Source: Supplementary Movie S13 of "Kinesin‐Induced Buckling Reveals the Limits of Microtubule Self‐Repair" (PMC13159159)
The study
The authors rebuild motor-driven microtubule bending outside cells, using purified proteins, and ask how bending and motor activity affect the microtubule lattice, and whether material from cells changes this.

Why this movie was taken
It compares the buckling assay in two conditions. Left: without HEK293 lysate. Right: with 20 µg/mL HEK293 cell lysate (wild type). No live cells are filmed. Microtubules (magenta) are made from calf brain tubulin; their stabilised ends (seed and cap) carry more dye (40% labelled) than the GDP lattice between them (12%). The biotinylated seed, at the minus end, is meant to be held on a streptavidin-coated surface, while surface-bound kinesin-1, powered by ATP, pushes on the rest. Kinesin is not visible here. The paper describes its lysate test as done without added free tubulin. Printed clocks run from 0 to 304 s in both panels; the frame interval is not stated for this movie. Scale bars 2 µm; the panels are at different magnifications.

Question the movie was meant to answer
Do the shape, movement and persistence of microtubules in this assay differ with and without cell lysate, and if so how?

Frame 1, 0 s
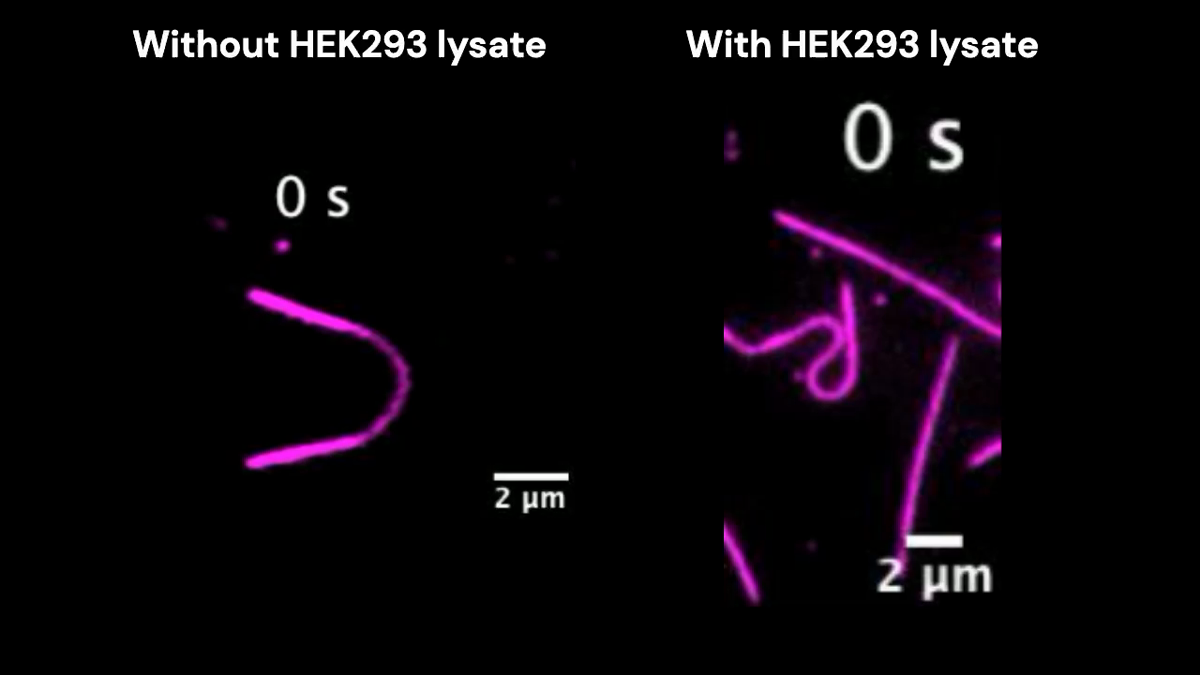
Each microtubule here is set up as a strut loaded by motors. Kinesin-1 fixed to the glass walks toward the plus end, so it drives the filament minus-end first. If the biotinylated seed at that end holds, the push has nowhere to go and the lattice between should buckle. The GDP lattice is intrinsically unstable and survives because the seed and cap protect its ends. With no free tubulin added, subunits lost from it could hardly be replaced, except perhaps by whatever the lysate brings. The experiment asks whether lysate proteins change how this strained lattice moves, bends and lasts.

Bending is already under way at clock 0. Without lysate, one microtubule is folded into a hairpin: its two heavily labelled, stabilised ends stay nearly straight for about 3 µm each, while the dimmer GDP lattice between them takes the curve, with a radius of roughly 1.5 µm. Brightness alone does not say which end is the seed. With lysate, one microtubule is wound into a tighter loop, under 1 µm in radius, and crosses or touches itself, while its neighbours lie straight. Segments are hard to tell apart there, so anchoring is uncertain. Both bent lattices appear continuous, and a single frame cannot show whether kinesin is still pushing.

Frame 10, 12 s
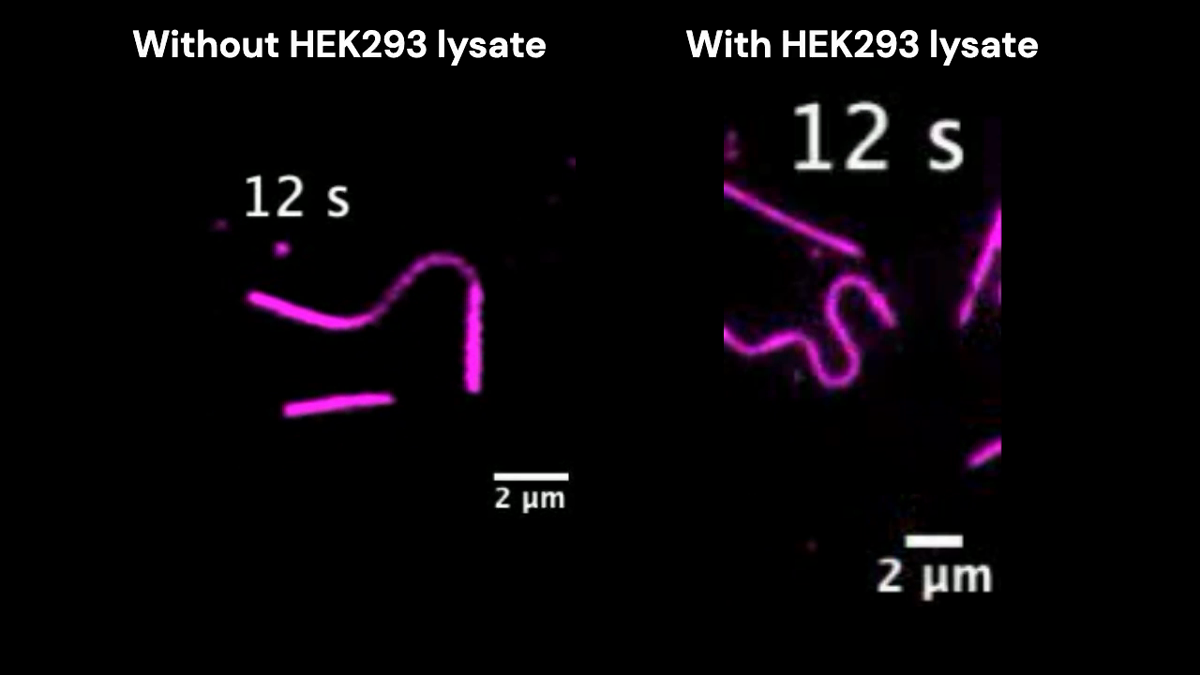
Kinesin is actively pushing both bent microtubules, and on the left the seed can now be identified. Without lysate, the outer tip of one stabilised end stays put, as expected for the anchored, minus-end seed. The other, the cap, advances lattice-first, the direction kinesin-1 would drive it. Its tip is displaced by about 6 µm in 12 s, roughly 0.5 µm/s by the printed clock. Supplementary Movie S2 shows this same filament with each step stamped 1.5 s instead of 2 s, so rates in the lysate-free panel could be a third higher. A separate short microtubule enters and glides at a similar speed, so it is not a broken-off piece. Fed forward against a held seed, the GDP lattice folds from a hairpin into an S, with its main bend tightening to about 1 µm radius.

With lysate, unbent neighbours glide at up to about 0.8 µm/s, so kinesin works there too. The looped microtubule opens, loops again and becomes serpentine, so its self-contact was not a lasting bond. Its left part barely moves, probably because it is held there, but its end lies out of view. Neither bent lattice visibly breaks.

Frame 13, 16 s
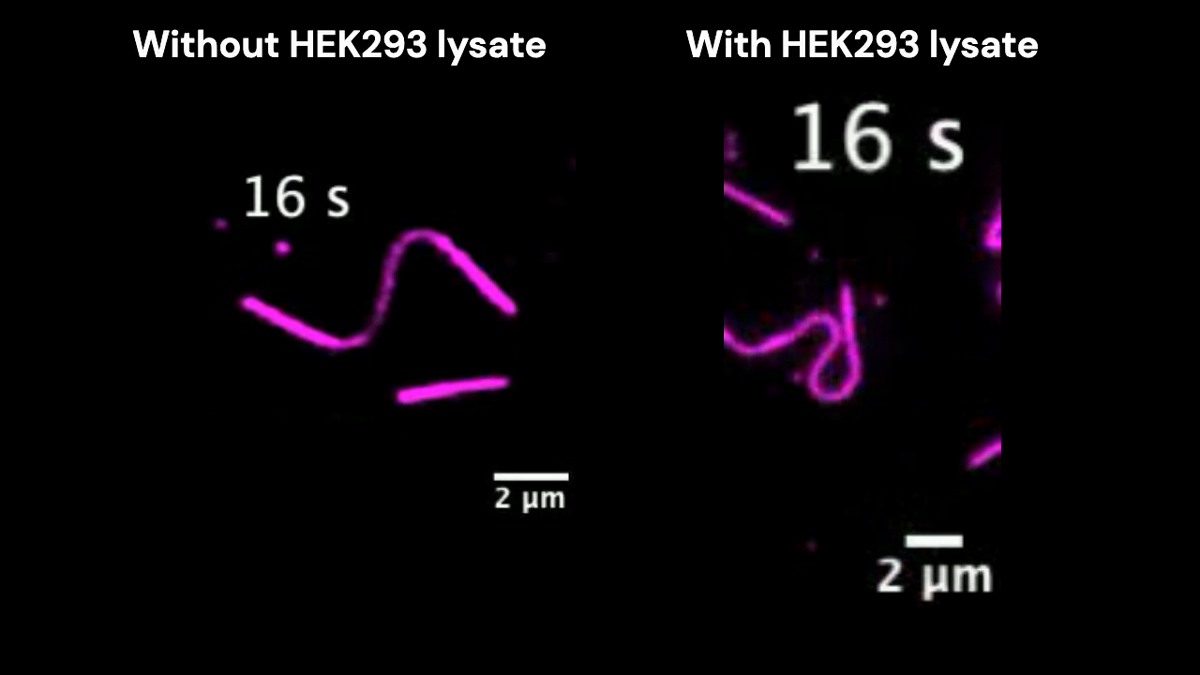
Kinesin keeps feeding both lattices forward, and the bends migrate while each lattice stays in one piece. Without lysate, the cap's lattice-facing end advances toward the bend as its outer tip swings round, turning the cap by about 45°. The crest relaxes slightly while the turn beside the seed sharpens from roughly 65° to 100°, so curvature is shifting toward the anchor, where forward motion is blocked. The seed tilts a little and its tip shifts only about 0.2 µm, suggesting that its attachment holds but allows some pivoting. The short neighbour, unrestrained, glides at about 0.75 µm/s without shortening.

With lysate, the left part again stays put while the free end is drawn in and swings upward. The slack closes into a teardrop, then a wider loop about 0.8 µm in radius that touches itself again. Two neighbours leave the view, probably by gliding, one at about 0.7 µm/s; another at the edge stays still, perhaps held. Neither condition shows a clear speed or survival advantage yet.

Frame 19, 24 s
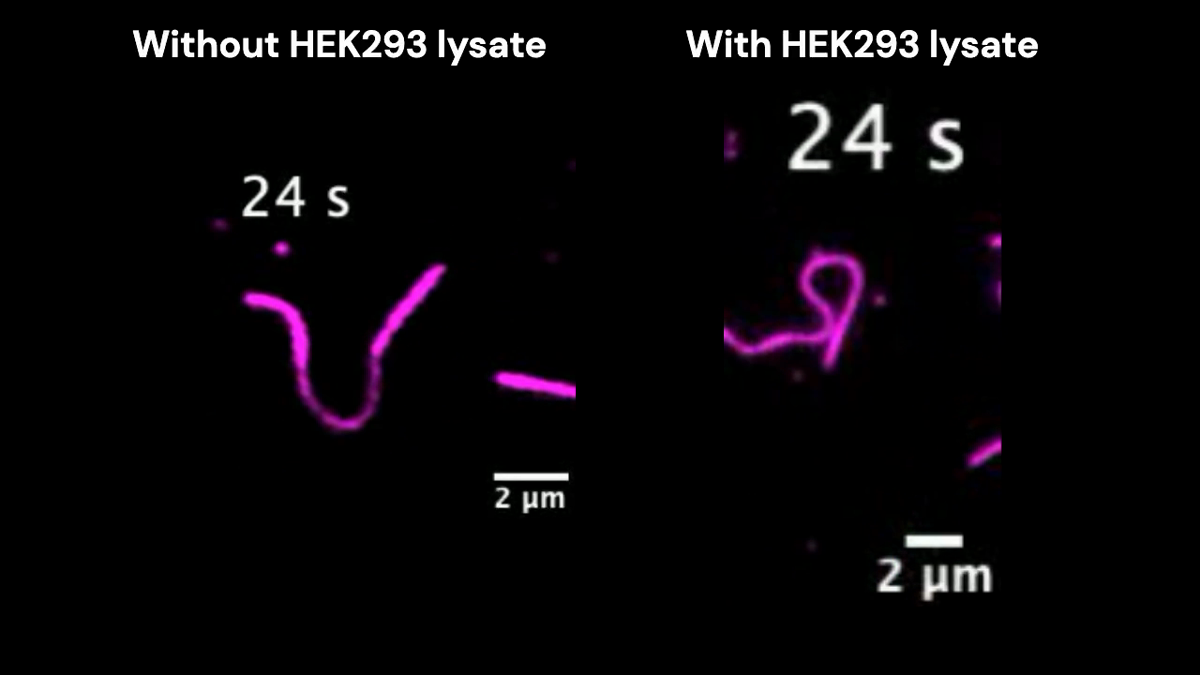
Without lysate, kinesin has pushed the buckle back into the anchor, and the stabilised seed itself now bends. The cap still advances lattice-first, its inner end covering about 3.4 µm in 8 s, while it turns by nearly 100°. The crest beside it unfolds, leaving a U about 1 µm in radius in the GDP lattice. The seed first pivots, then curves through nearly a right angle while its tip stays put, so stabilisation prevents neither bending nor load transfer. The short neighbour's trailing end slows from about 0.75 to 0.2 µm/s. The buckle keeps moving, so general ATP loss is unlikely; a local snag or fewer engaged motors could explain it.

With lysate, the free end trails through the lower loop, which opens out. The upper bend rises about 2 µm and closes into a new loop, roughly 1 µm in radius. The self-contact again releases, arguing against firm crosslinking. Both bent lattices remain continuous, with no clear lysate effect yet.

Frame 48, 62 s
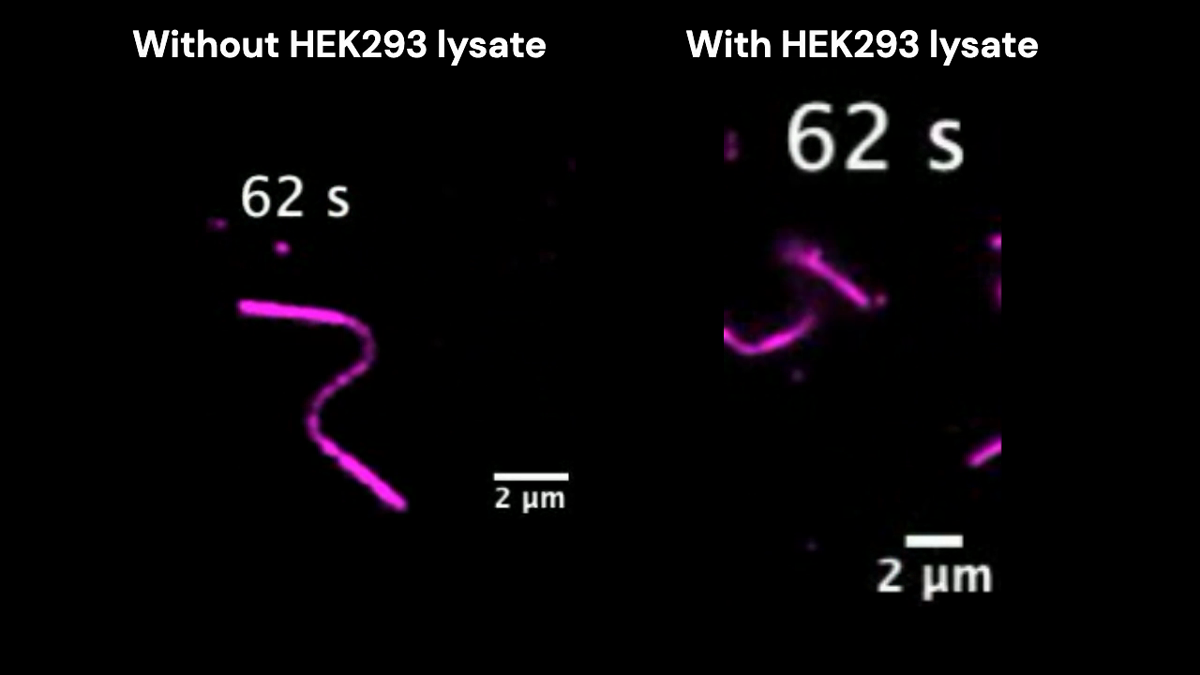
Without lysate, the anchored microtubule now beats like a flagellum: it passes from U to S to hairpin and back, and the U and S return about 32 s apart by the printed clock (24 s if the clock of Supplementary Movie S2, which shows the same filament, is right). The seed tip stays held while the seed swings around it. Kinesin pushes along the lattice, so as the bend reorients the filament the force turns too, and buckling repeats; similar beating is known from other pinned-filament gliding assays. The seed bends and then straightens, so its deformation is largely elastic, and the GDP lattice survives a full cycle. The short neighbour stalls before leaving, favouring a local snag over ATP loss.

With lysate, the buckle also cycles, its lower loop returning roughly every 16–18 s, but one filament with a different, uncertain free length cannot assign that rate to lysate. It is continuous at 56 s; by 62 s a gap separates the held part from a segment with a hazy end. This may be the first break, but the fading ends also fit a stretch lifting out of focus or moving fast. If it broke, the freed piece should glide away.

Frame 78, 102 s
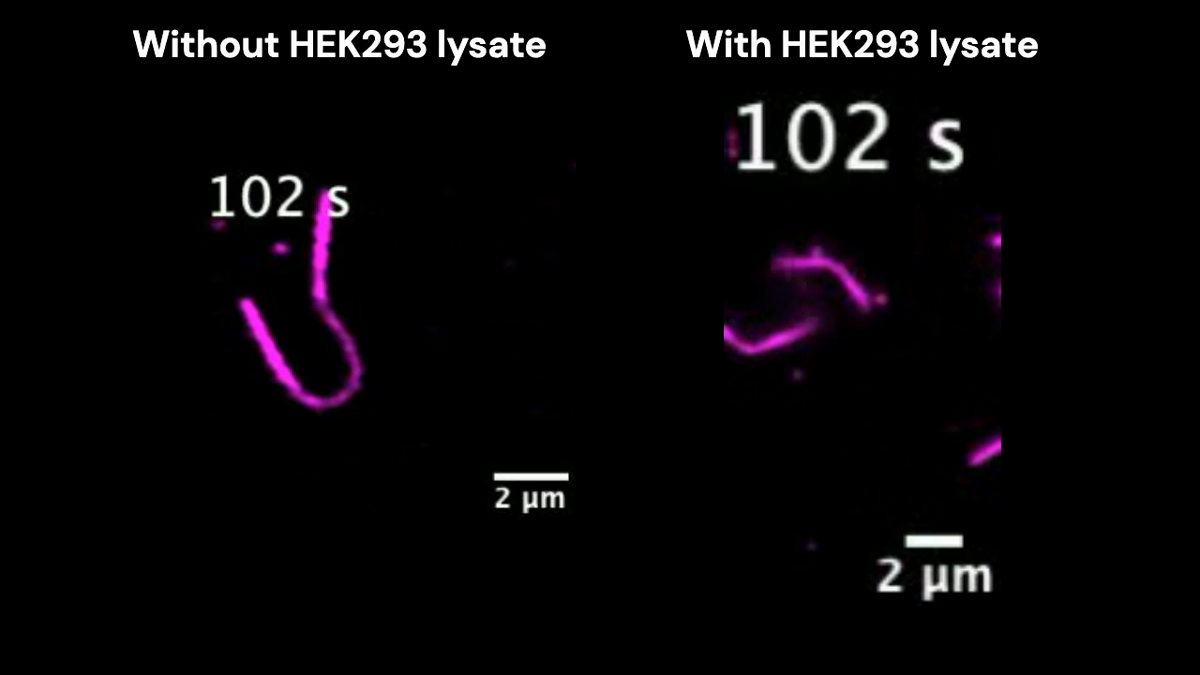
Both buckled microtubules keep cycling without breaking, and the gap suspected at 62 s was not a break. With lysate, hazy gaps reopen at 86–88 s and 102 s in nearly the same place, and the first two end in an outward release. By 66 s the lattice is one continuous, unfolded curve; between 88 and 90 s the free end swings out at 2.3 µm/s or more, about three times gliding speed. That fits a stretch lifting off its motors and out of focus, then straightening by its stored bending energy. Other pinned microtubules likewise detach, straighten and buckle again [PMC9719553]. Kinesin then draws the end back lattice-first and refolds it. The visible stretch measures about 13 µm whenever continuous, so no piece was lost.

Without lysate, the cap reverses direction repeatedly and also springs: between 90 and 92 s it turns by about 110°, its tip moving at roughly 1.9 µm/s. The finer-sampled Supplementary Movie S2 of this filament shows the cap tip jumping almost 3 µm within 0.6 s during this swing, too fast for motor stepping. By 94–96 s the load bends the seed by about 80°; by 102 s it is straight again but pivoted about 60° around its held tip. Total length stays near 10 µm, so repeated bending causes no visible subunit loss at the ends.

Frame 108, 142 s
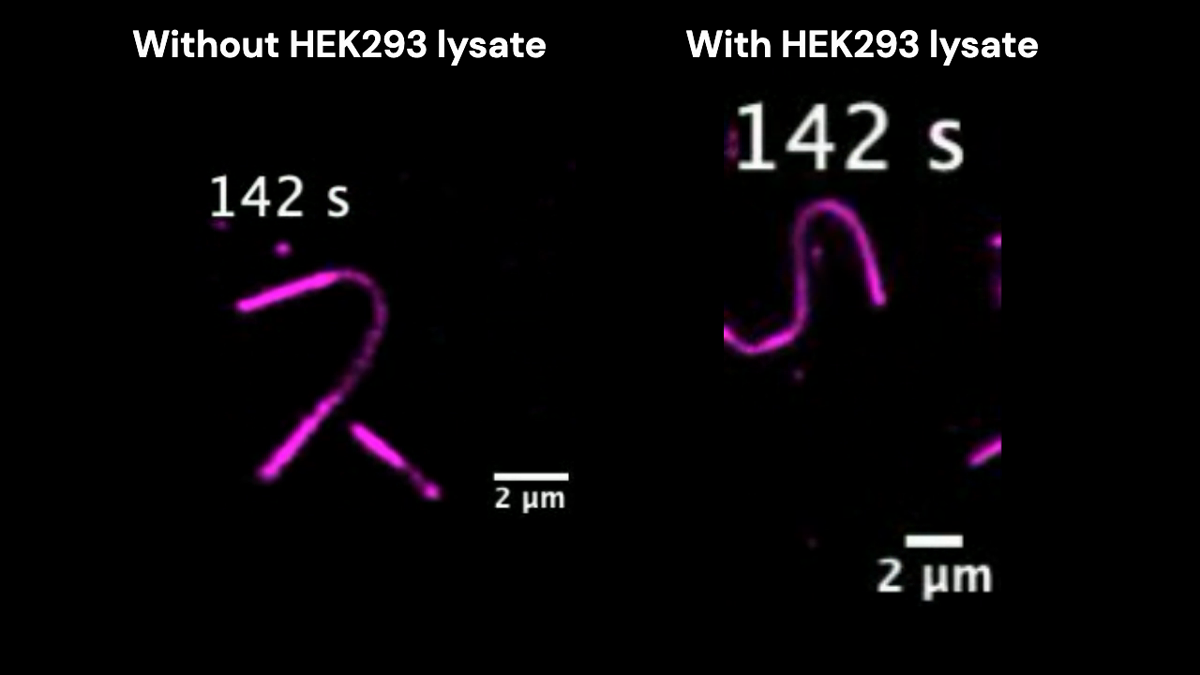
Without lysate, kinesin drives the pinned microtubule into its tightest visible coil so far, yet its lattice recovers. It cycles through U and S shapes, then by 136 s the GDP lattice closes into a loop about 0.7 µm in radius while the seed curves through roughly a right angle. By 138 s the loop has sprung open, and by 142 s the seed is straight, its tip still held. Total length remains about 10 µm, so this strain leaves no visible break or end loss.

A second microtubule glides in and crosses the coil, slowing to about 0.4 µm/s beside it. As the coil springs open it lurches forward about 2.5 µm in 2 s, then stands still until 142 s. The opening coil probably dragged or pushed it, since gliding alone is slower; too few engaged motors could explain the stop. Both filaments separate intact, arguing against lasting adhesion.

With lysate, the gap lasts until 106 s while the outer piece moves no faster than a glider, which favours a stretch lifted out of focus over one whipping too fast to resolve. By 108 s one continuous arc spans it. The filament then passes from hook to serpentine, teardrop and tall arch, again releasing self-contact. Both filaments still persist, with no clear lysate advantage.

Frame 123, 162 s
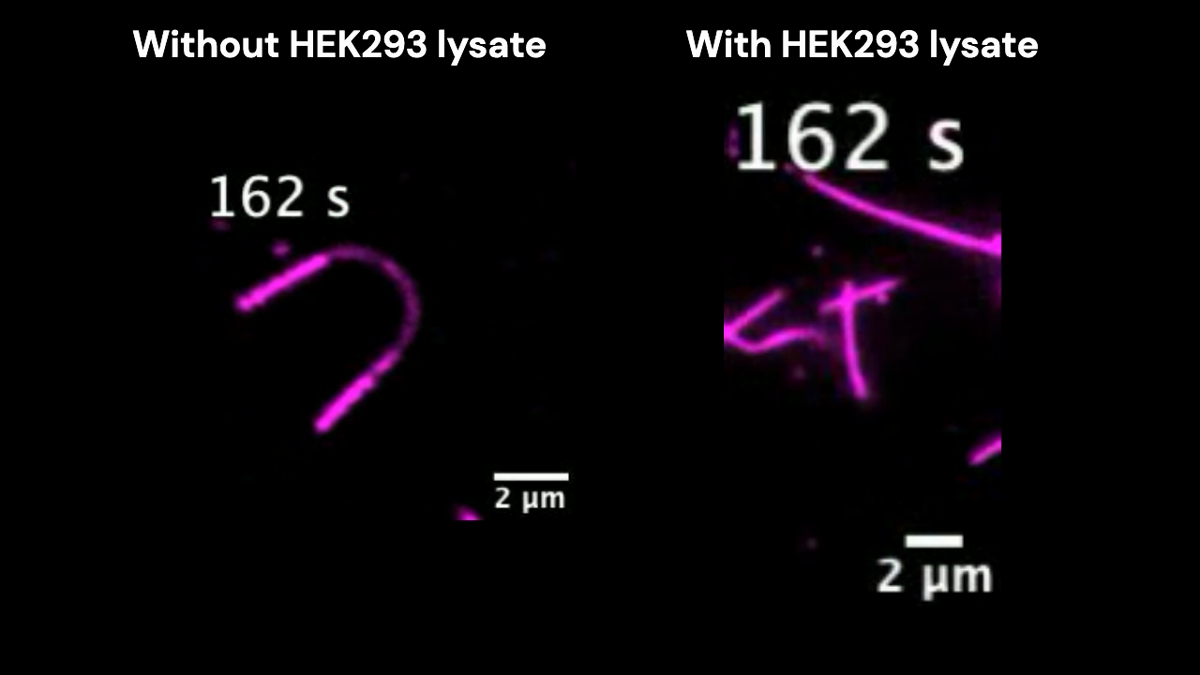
With lysate, the buckled microtubule briefly sheds its load, straightens, and is then compressed again. Its arch pauses from 146 to 150 s with its held-side limb dim, as if lifted off the surface, then unfolds into a nearly straight strut by 152 s. The free end swings outward at about 2.4 µm/s, three times gliding speed and against the drive, probably elastic recoil after some kinesins let go. A small bend at the held part remains. Motors then draw the end back lattice-first at 0.6–0.8 µm/s, folding the lattice into a serpentine.

By 162 s a gap hides the new bend. The straight stretch beyond it shortens by about 1.6 µm in 2 s as its free end advances, which fits lattice feeding into a lifted or blurred bend better than a freed piece of fixed length. Three other microtubules glide in at roughly 0.5–0.7 µm/s, so ATP and motors remain active.

Without lysate, the cap advances 1.2 µm by 146 s, nearly stalls until about 158 s, then creeps forward, and the U widens. The departing neighbour still glides early in that stall, favouring local motor shortage or obstruction, but it too nearly stops at the edge of view from 156 s, so a wider slowdown is possible. Length stays near 10 µm.

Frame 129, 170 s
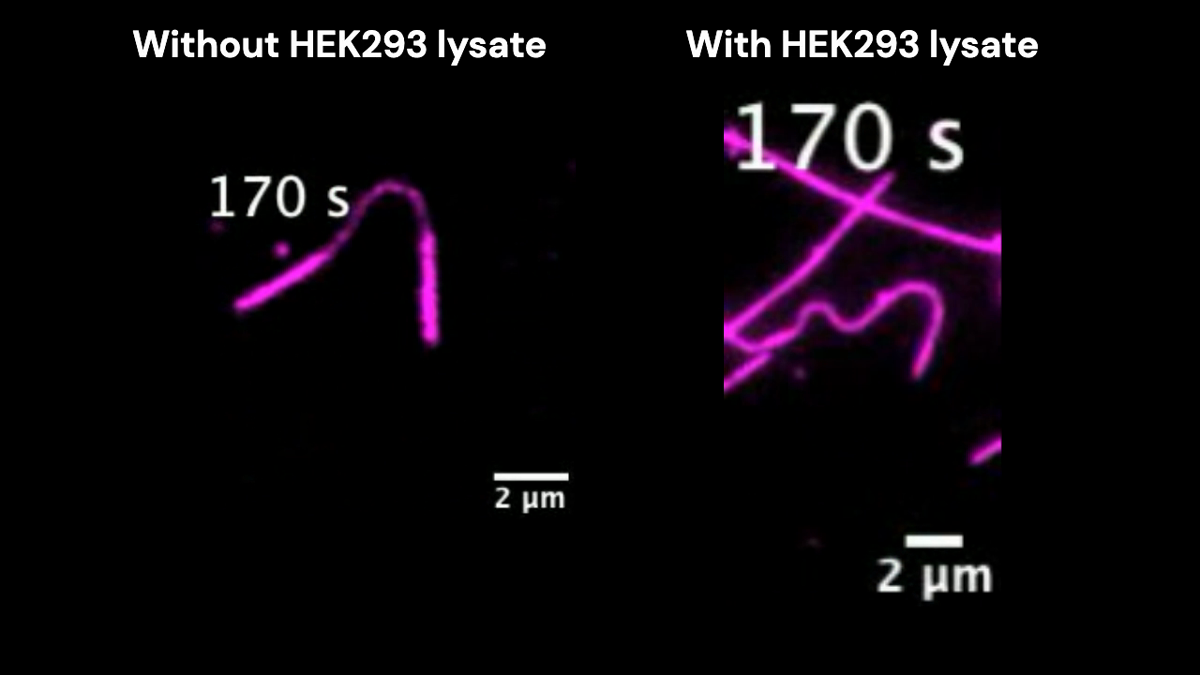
With lysate, the 162 s gap was not a break: two seconds later the same filament is continuous, and a complete teardrop occupies the gap, so that bend had probably lifted out of focus or moved too fast to resolve. The teardrop opens as the free end sweeps out at about 1 µm/s. Kinesin then draws that end back lattice-first at roughly 0.75 µm/s, and the compressed lattice folds into two short bends near the held part, each under 1 µm in radius. A short microtubule crosses the held part and another crosses a long neighbour, both gliding at about 0.7 µm/s, so neither crossing forms a lasting link.

Without lysate, the stall ends. The cap jumps forward at about 0.8 µm/s, pauses and advances again, turning by nearly 50°; the uneven pace fits a changing number of engaged motors. The U tightens to about 0.8 µm radius with a counter-bend beside the seed, which stays straight and held. Both buckled lattices persist.

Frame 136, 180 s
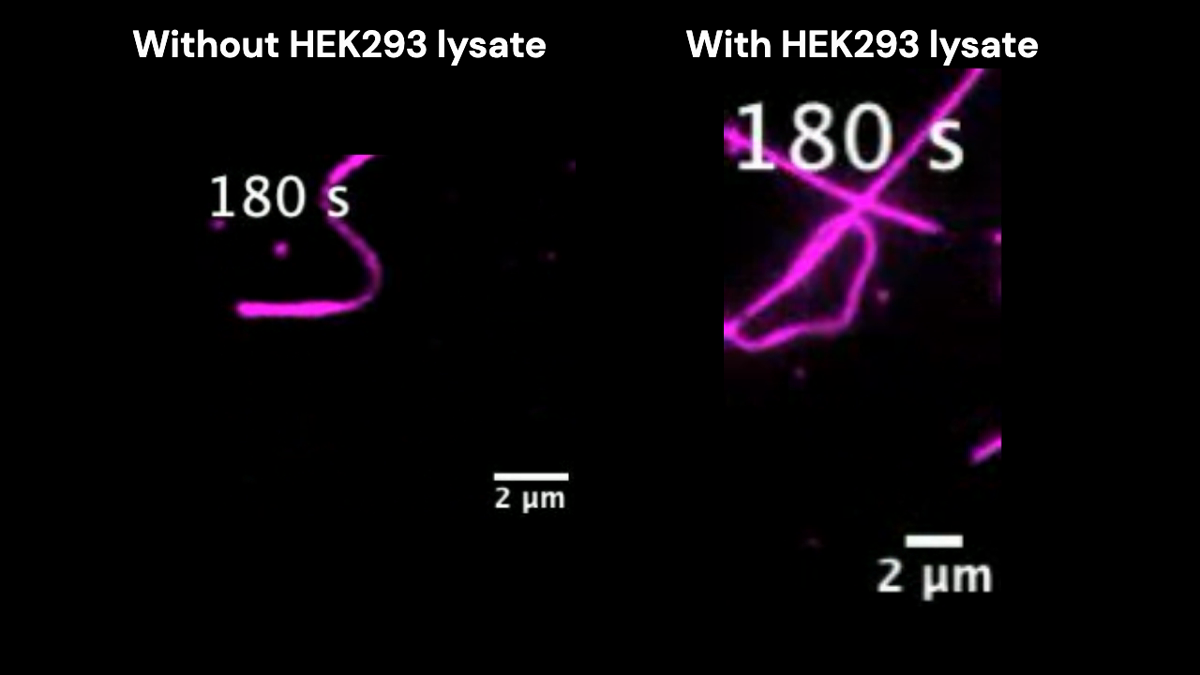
Without lysate, kinesin completes another beat by driving the cap lattice-first at a steady 0.5–0.6 µm/s, so the earlier stall has cleared. The buckle grows past the top of the view, which explains the apparent gap in the lattice. Load then reaches the seed: it sags by 178 s with a nearly right-angled turn beside it, and by 180 s is straight again but swung about 30° around its held tip. The visible GDP lattice stays continuous; total length can no longer be measured.

With lysate, the two short bends rise into a small loop across a gliding microtubule. The loop blurs at 178 s and is a broad teardrop by 180 s, probably a fast elastic rearrangement. Its returning arm overlies the glider, hiding the free end. The glider stays straight at about 0.7 µm/s, so contact hardly hinders it. The long neighbour's end withdraws similarly fast, as gliding predicts. The spot left behind at the edge of view was already there before this microtubule arrived, so it is not a broken-off remnant.

